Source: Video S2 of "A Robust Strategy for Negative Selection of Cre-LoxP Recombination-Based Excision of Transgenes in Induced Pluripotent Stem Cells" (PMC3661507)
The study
The authors reprogram mouse embryonic fibroblasts into induced pluripotent stem cells (iPSCs) with one loxP-flanked lentiviral cassette (Myc, Klf4, Oct4, Sox2 and HSV-tk). They then use transient Cre recombinase to cut the cassette out, select with ganciclovir, and test the resulting cells.

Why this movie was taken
It is part of testing the excised iPSC clones in a cardiac mesoderm differentiation protocol (hanging drops for 2 days, then plating on gelatin, with ascorbic acid). The fibroblasts came from a Myh6-GFP transgenic mouse, so green reports activity of the alpha-myosin heavy chain (Myh6) promoter, a cardiac muscle promoter. Single panel, live fluorescence video of a culture; Video S1 is described as phase-contrast. The text discusses cultures at about day 9 of differentiation, but the movie's exact day, clone, frame interval and scale are not given. The file has 186 frames, only about 30 of them distinct.

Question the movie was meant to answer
After the cardiac protocol, is the Myh6 reporter on in these cells, and what, if anything, do the reporter-positive areas do over time?

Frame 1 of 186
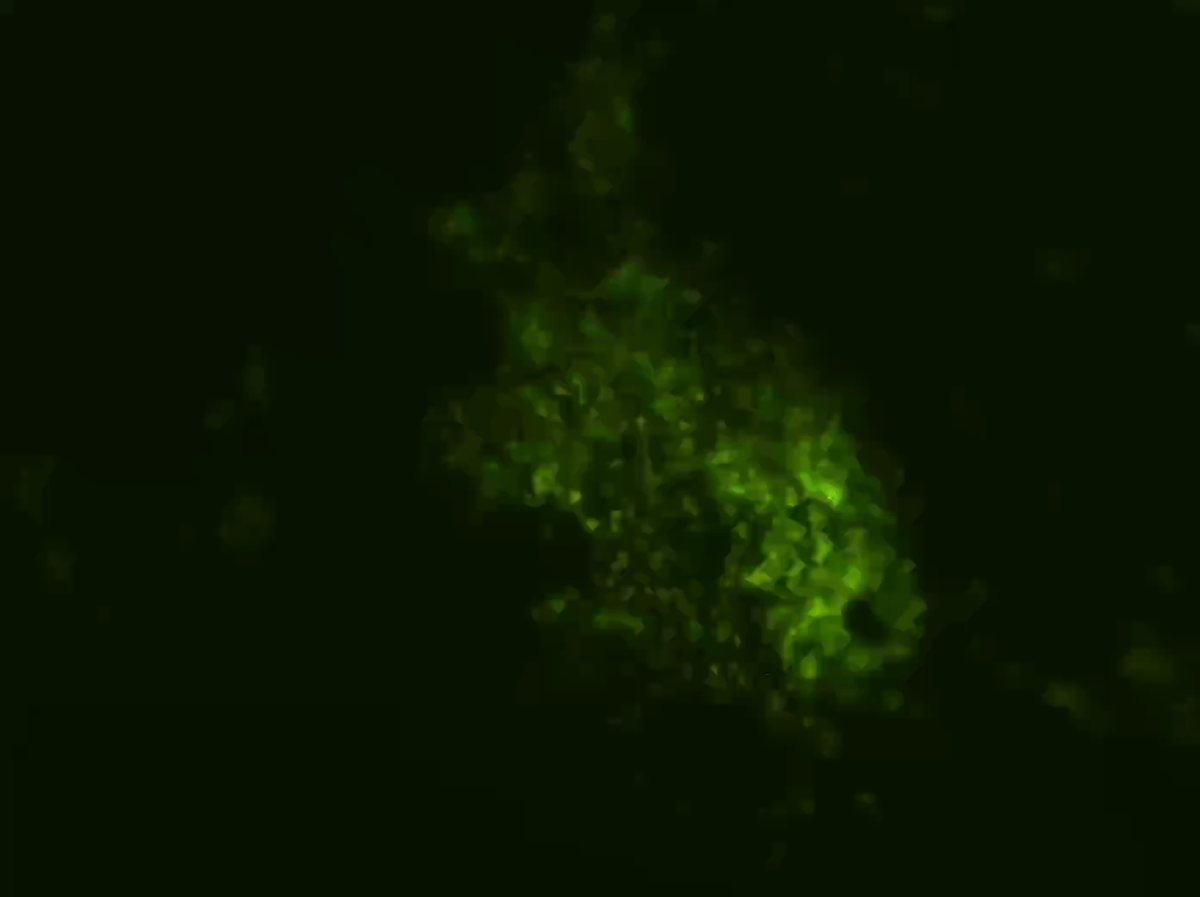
Mouse iPSCs, freed of their reprogramming cassette by Cre, have been pushed toward cardiac mesoderm here, and part of the culture has probably become heart muscle. Some cells in such cultures normally switch on cardiac transcription factors, which activate Myh6, the gene for the alpha-myosin heavy chain motor of the sarcomere. In this line the Myh6 promoter also drives GFP, so GFP marks cells that have entered the cardiomyocyte programme. It does not report calcium or force, and because GFP usually lasts for hours or longer, any change within seconds would more likely come from movement than from transcription.

The reporter is already on in one large, irregular patch. It is strongest along one flank, where cells are packed around a small unlabelled gap (perhaps a cavity or a GFP-negative cluster), and weaker and speckled elsewhere. Most of the surrounding culture is dark, as expected if only some cells became cardiac; the faint scattered spots could be weak expression or autofluorescent dead cells.

In other cardiac cultures, pacemaker-like cells fire spontaneously, gap junctions spread the depolarisation, and calcium entry triggers sarcomere shortening. The movie tests whether this patch does that: a coupled patch should shorten and relax rhythmically. One still frame cannot show it.

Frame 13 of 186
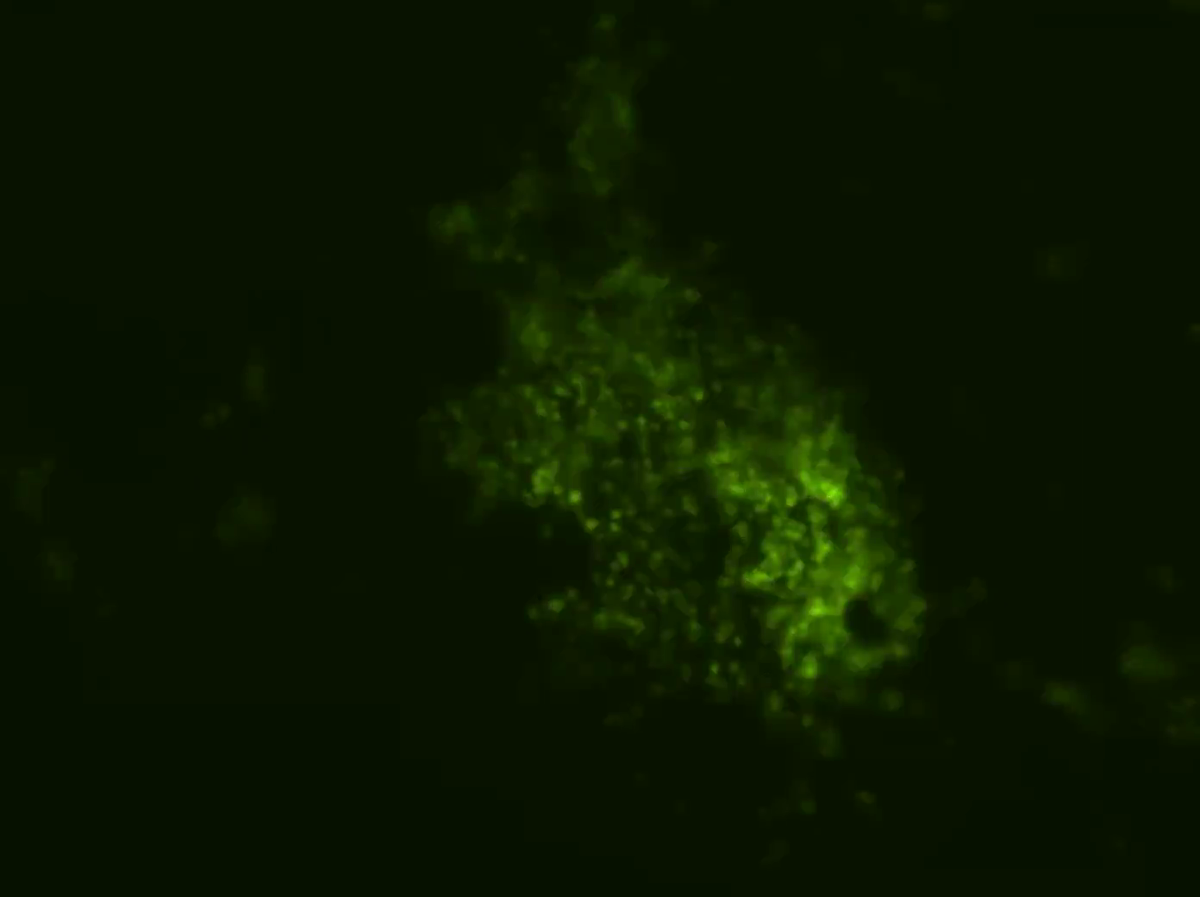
The Myh6-GFP patch shows no contraction over this interval: its outline, the brightest cell groups and the unlabelled gap all keep their positions. The finer grain now visible comes from the video encoding sharpening after a coarse start, so it does not mean that cells have rearranged or made more GFP.

That added detail shows that the weaker region contains many small, separate bright spots, probably individual GFP-positive cells or small clusters among dimmer or negative neighbours, while the strong flank is more continuous. If so, cardiac commitment is mosaic, and the dense flank is the likelier place for cells to be well coupled.

Stillness does not rule out beating. The patch may be resting between beats, or a brief twitch may have fallen between the few distinct images. It may also be quiescent, because Myh6 promoter activity shows cardiac identity but not working sarcomeres, calcium handling or pacemaking.

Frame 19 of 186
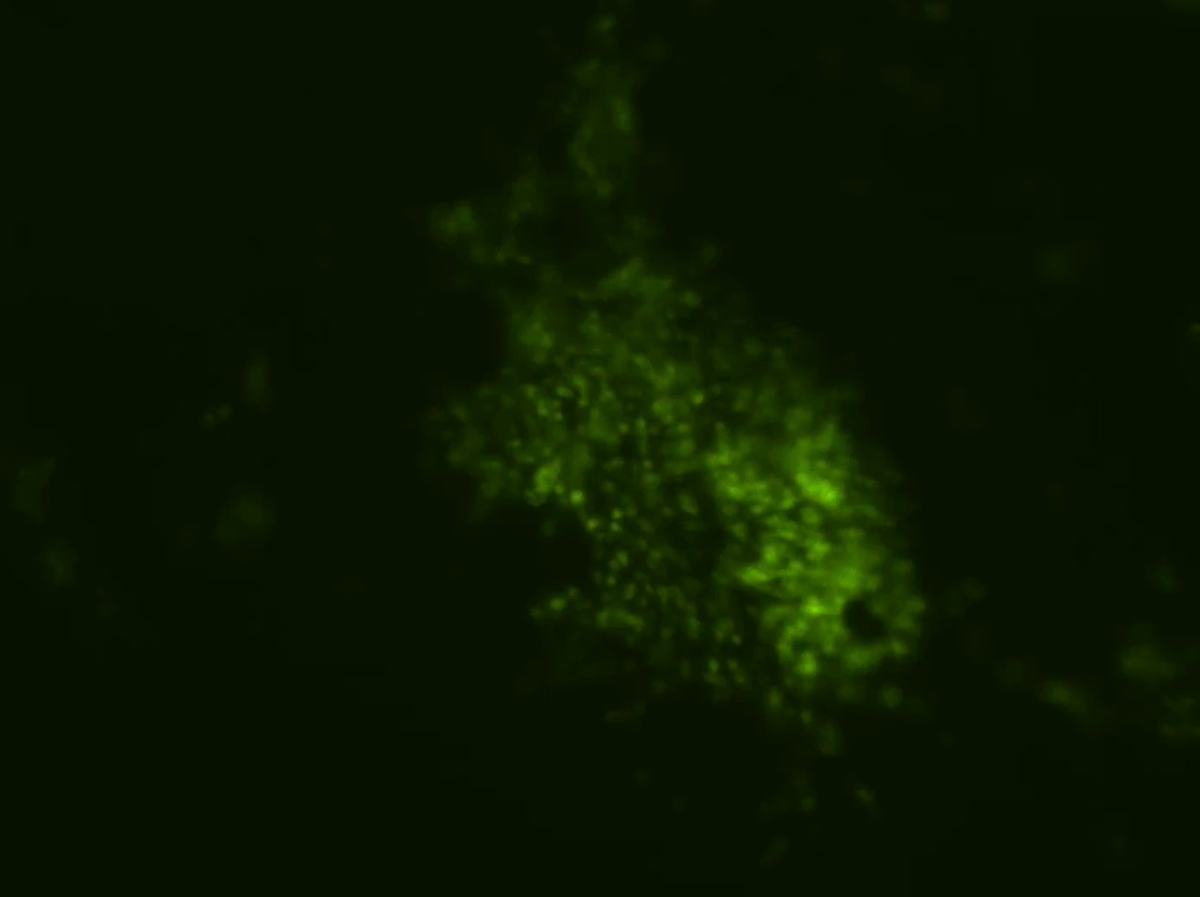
The Myh6-GFP patch is probably contracting: its cells move toward its own middle from several sides, the first sign of mechanical activity. The bright cell group above the unlabelled gap has moved inward, toward the speckled region; the gap and its rim follow along the flank by somewhat less; and the speckled cells on the opposite edge move the other way, toward the flank. The patch's area falls by about 2%. Stage drift would carry everything in one direction, and the faint spots far outside the patch stay put.

The likely cause is sarcomeres shortening in cells that are joined to one another. The strongest local shortening is in the speckled region beside the dense flank, so these sparser cells are probably not just being pulled. A patch in which only the flank contracted should stretch them. GFP cannot show which cells make the force, and unlabelled cells among them could contribute.

The flank looks drawn out sideways, along its direction of travel, so motion blur is the simplest reason. The signal strength barely changes, so there is no sign of new GFP. One displacement does not establish beating; the cells would have to return and repeat it.

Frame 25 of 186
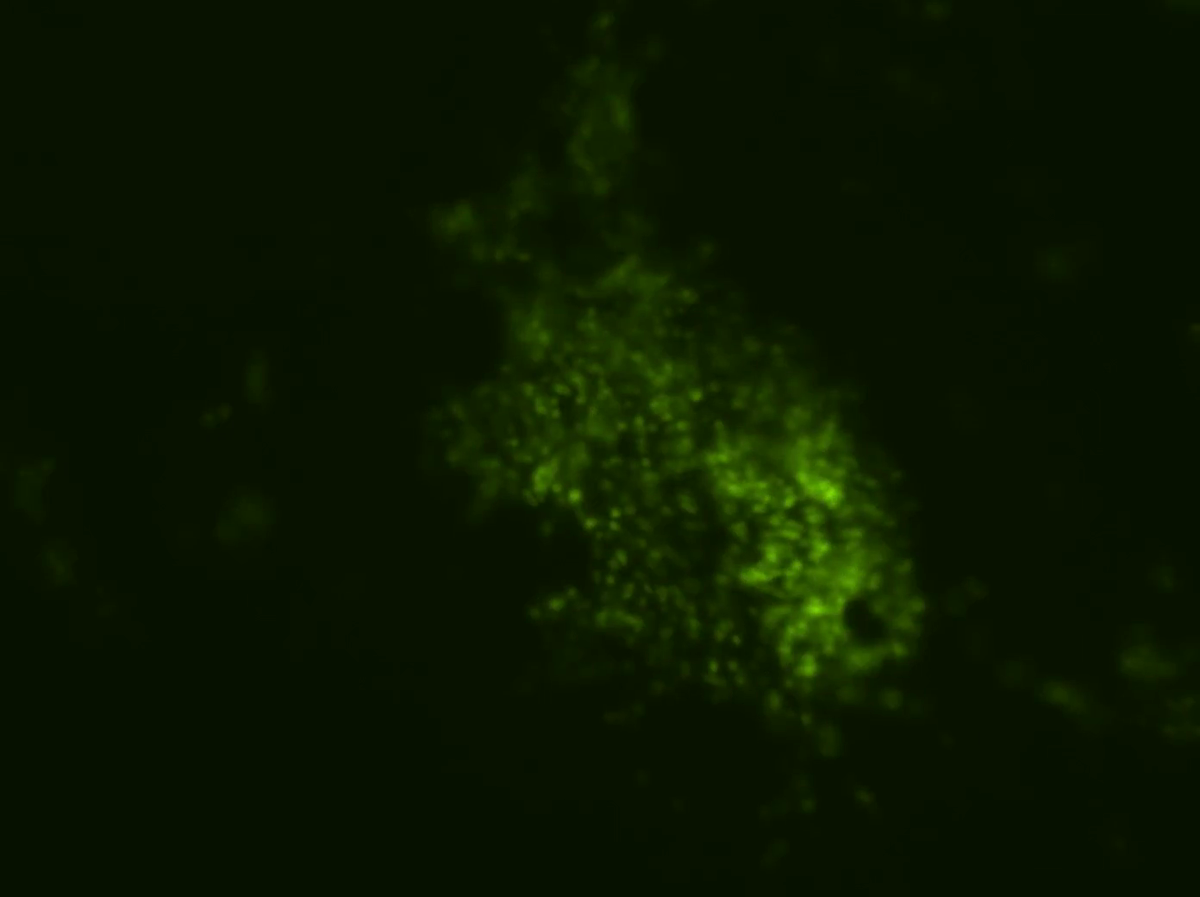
Most of the Myh6-GFP patch is probably relaxing after its first contraction, but it has recovered only about half of its shortening. The bright group above the unlabelled gap has moved back toward the patch's outer margin, the gap and its rim have followed, and the speckled cells on the opposite edge have moved away from the flank, so both sides spread apart. The dense cells look more separate again, as expected once they move less.

The narrow end of the patch farthest from the gap behaves differently: its cells are closer together than before, an area loss of nearly 3%, while the dense flank has almost regained its length. Contraction therefore probably reaches this end later, or lasts longer there. It could reflect slower conduction, slower local calcium handling or looser attachment, and this movie cannot separate them.

In cardiomyocytes generally, relaxation follows when SERCA pumps and the sodium-calcium exchanger clear cytosolic calcium, myosin releases actin, and stretched titin and matrix recoil. This movie shows only the displacement. A reversal fits a twitch better than migration, but rhythmic beating still needs a repeat.

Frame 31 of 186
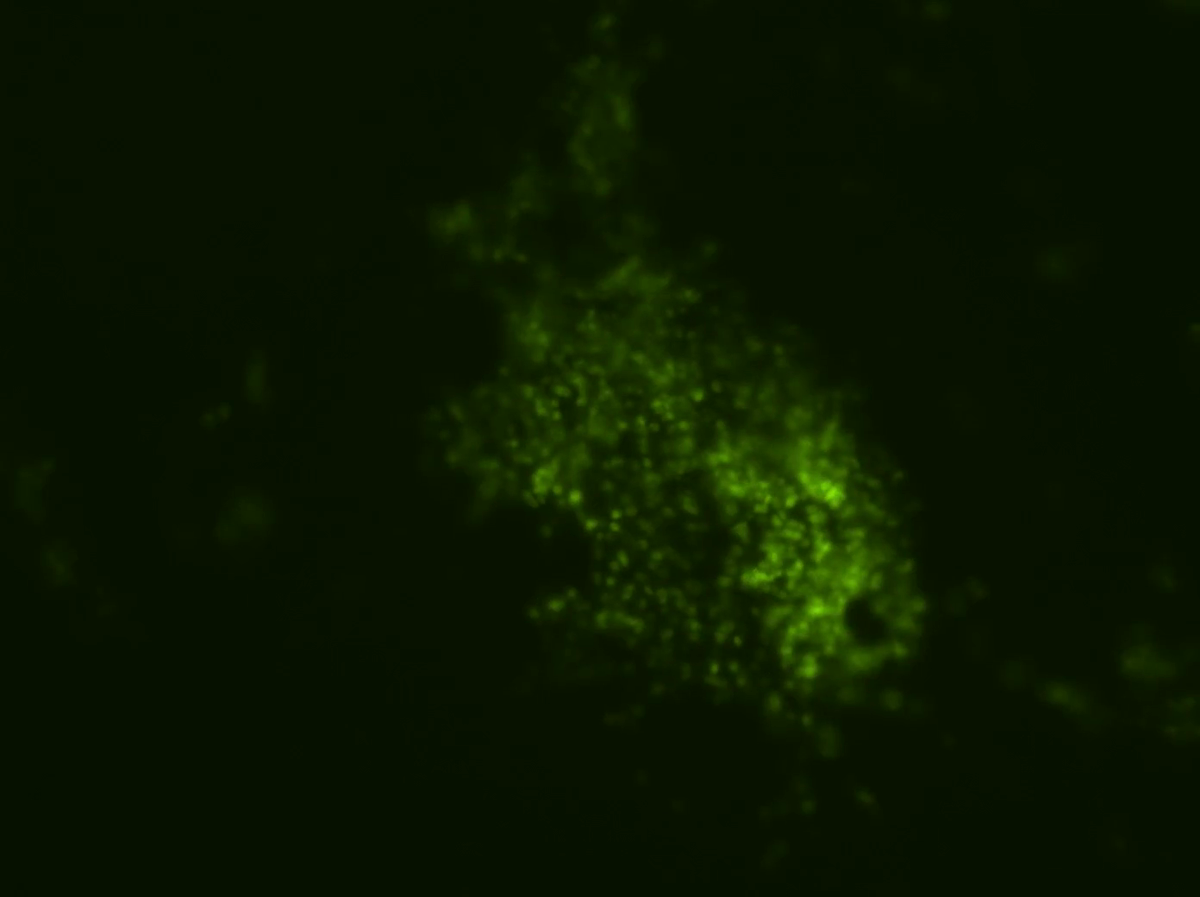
The Myh6-GFP patch completes its first relaxation and is now almost at rest. The bright group above the unlabelled gap moves outward by about as much again as in the previous step, the gap and the speckled cells also shift back, and only a few percent of the contraction is left. The narrow end farthest from the gap, which was still shortened while the flank recovered, now lengthens too, so the whole patch has released its tension. Cells in the dense flank that looked drawn out sideways appear as compact, separate spots, as expected when they stop moving.

No second contraction is visible. A pause like this would fit diastole, when low cytosolic calcium leaves troponin and tropomyosin blocking most myosin binding to actin, until a pacemaker-like cell fires again; none of those steps is reported here. The GFP pattern is unchanged, so there is no sign of new cells switching on the promoter. One twitch and its recovery still need a repeat to show rhythm.

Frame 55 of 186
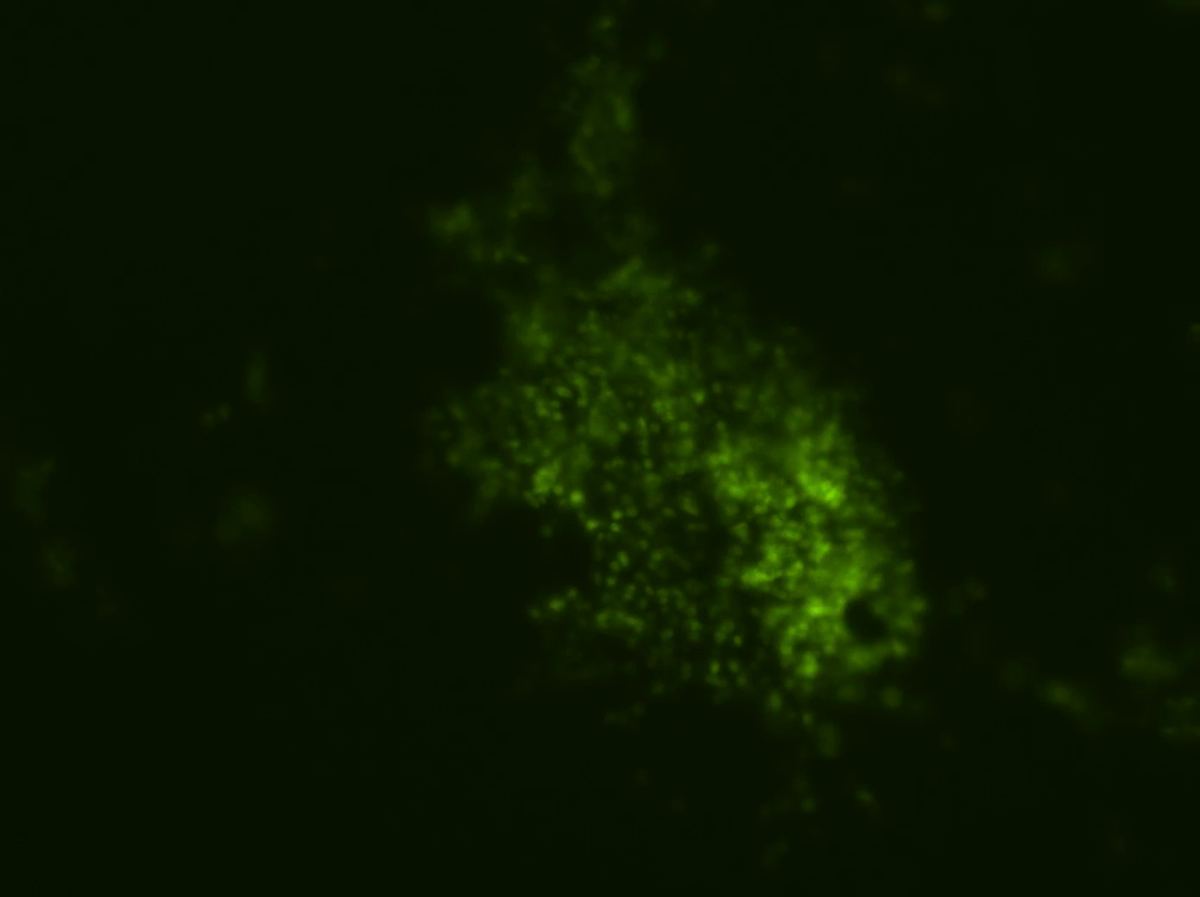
The Myh6-GFP patch stays mechanically at rest for nearly all of this interval, and a second contraction starts at its end. Through the rest the bright group above the unlabelled gap, the gap and the speckled cells keep the arrangement they recovered after the first twitch, apart from a faint last creep outward. This supports elastic return to a resting length rather than migration.

At the end the bright group edges inward, the gap shifts toward the patch's middle, and the far speckled cells edge toward the flank, so opposite sides converge as in the first contraction. The movement is about a third as large, and the dense cells blur, as expected if the image caught the upstroke. A focus change would not make opposite sides converge.

The speckled region beside the flank shortens most, and the flank somewhat less, while the narrow end farthest from the gap does not shorten and may be slightly stretched. This fits contraction beginning in the broad part of the patch and pulling on an end that is not yet active. A pacemaker-like cell has probably fired and gap junctions spread the signal, though neither is reported here.

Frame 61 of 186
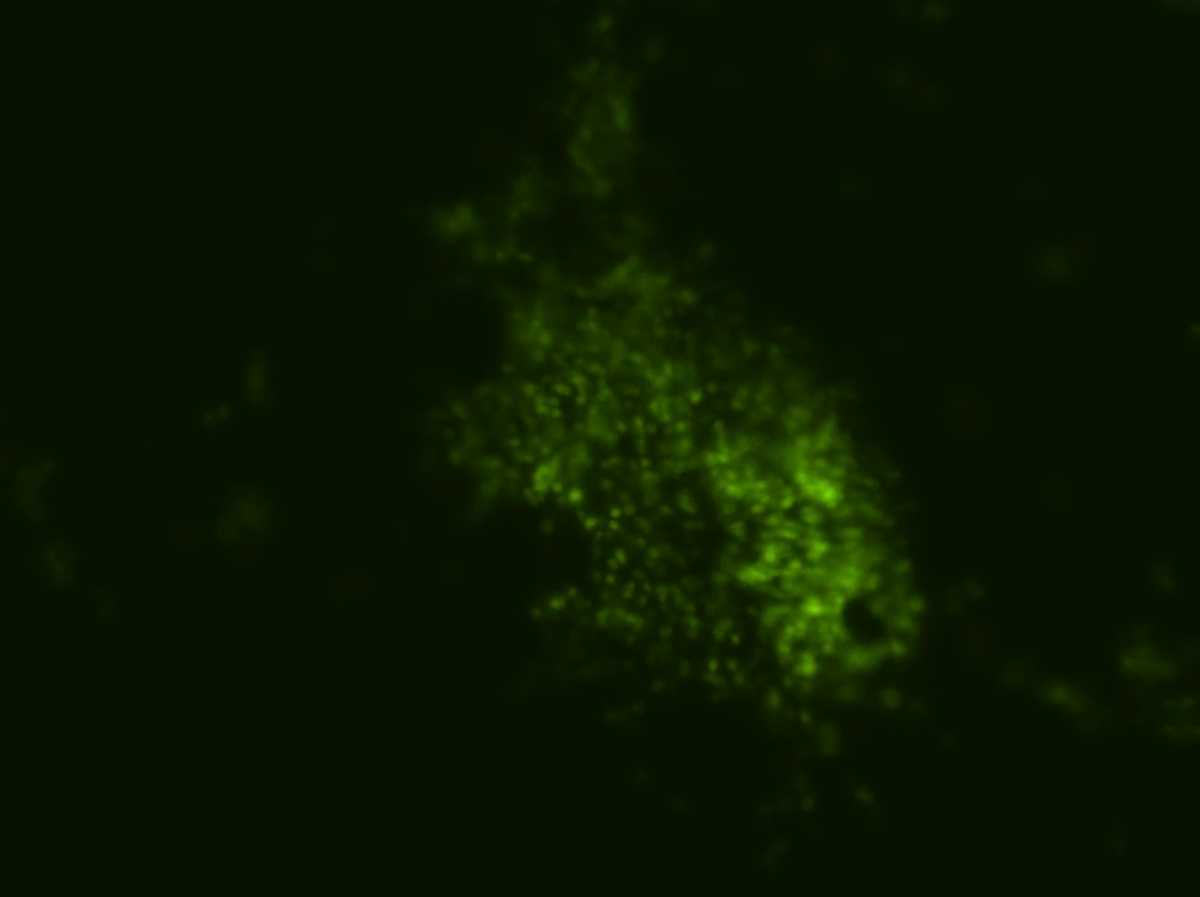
The Myh6-GFP patch is now well into its second contraction, which strengthens the case for beating over a single twitch. The bright group above the unlabelled gap has moved about three times farther inward than at the onset, the gap and the lower rim have followed toward the patch's middle, and the patch has lost about 2% of its area, as in the first contraction. The speckled cells on the far edge move too, so they are part of the contracting tissue and not a fixed reference.

The pattern of shortening has changed within the beat. The narrow end farthest from the gap, which did not shorten at the onset, is now the most strongly shortened part, while the cells around the gap are hardly shortened among themselves and are mostly carried along. Contraction therefore probably spreads from the broad part of the patch to this end. The end was not shortened while it was only being pulled, so its cells probably contract themselves.

Recurrence at the same site suggests one coupled group, probably triggered by spontaneous pacemaker-like firing, though recovery has yet to be seen.

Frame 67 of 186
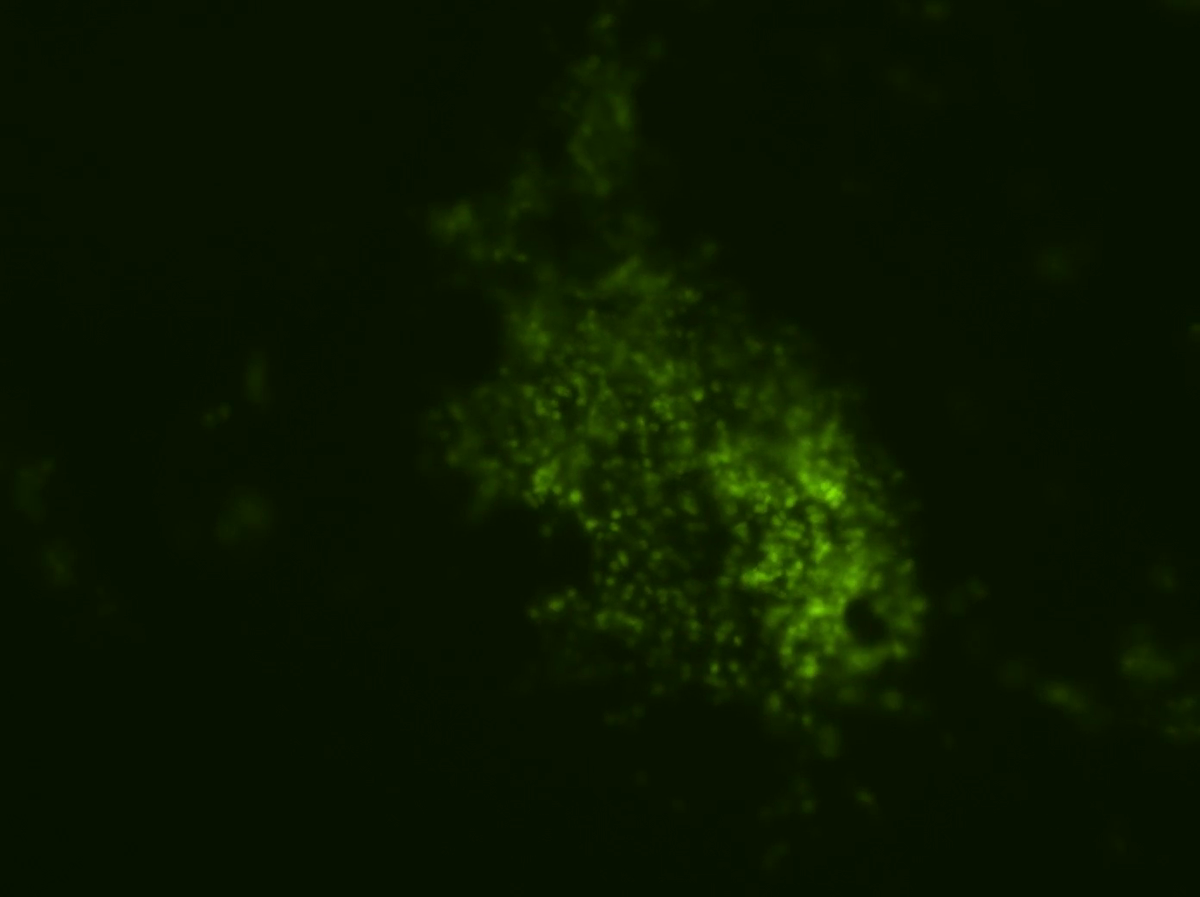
The Myh6-GFP patch has almost fully relaxed from its second contraction, completing the repeat that earlier notes were waiting for. The bright group above the unlabelled gap has moved back toward the patch's outer margin, the gap and its rim have returned, and the speckled cells on the far edge have also gone back, so the recovery involves the whole patch. Less than a tenth of the shortening remains, and the dense cells are again compact, separate spots.

Two shortenings and two returns to the same layout, with a rest between, make beating by coupled cardiomyocytes the best reading; migration or drift would not be expected to return there twice. The return looks more complete than in the first image after the earlier contraction, probably because this image falls later in the beat. It takes place between two successive distinct images, so its true speed cannot be read, and two cycles do not establish a regular rhythm. The underlying pacemaking and calcium cycling remain inferred, since GFP reports only promoter activity.

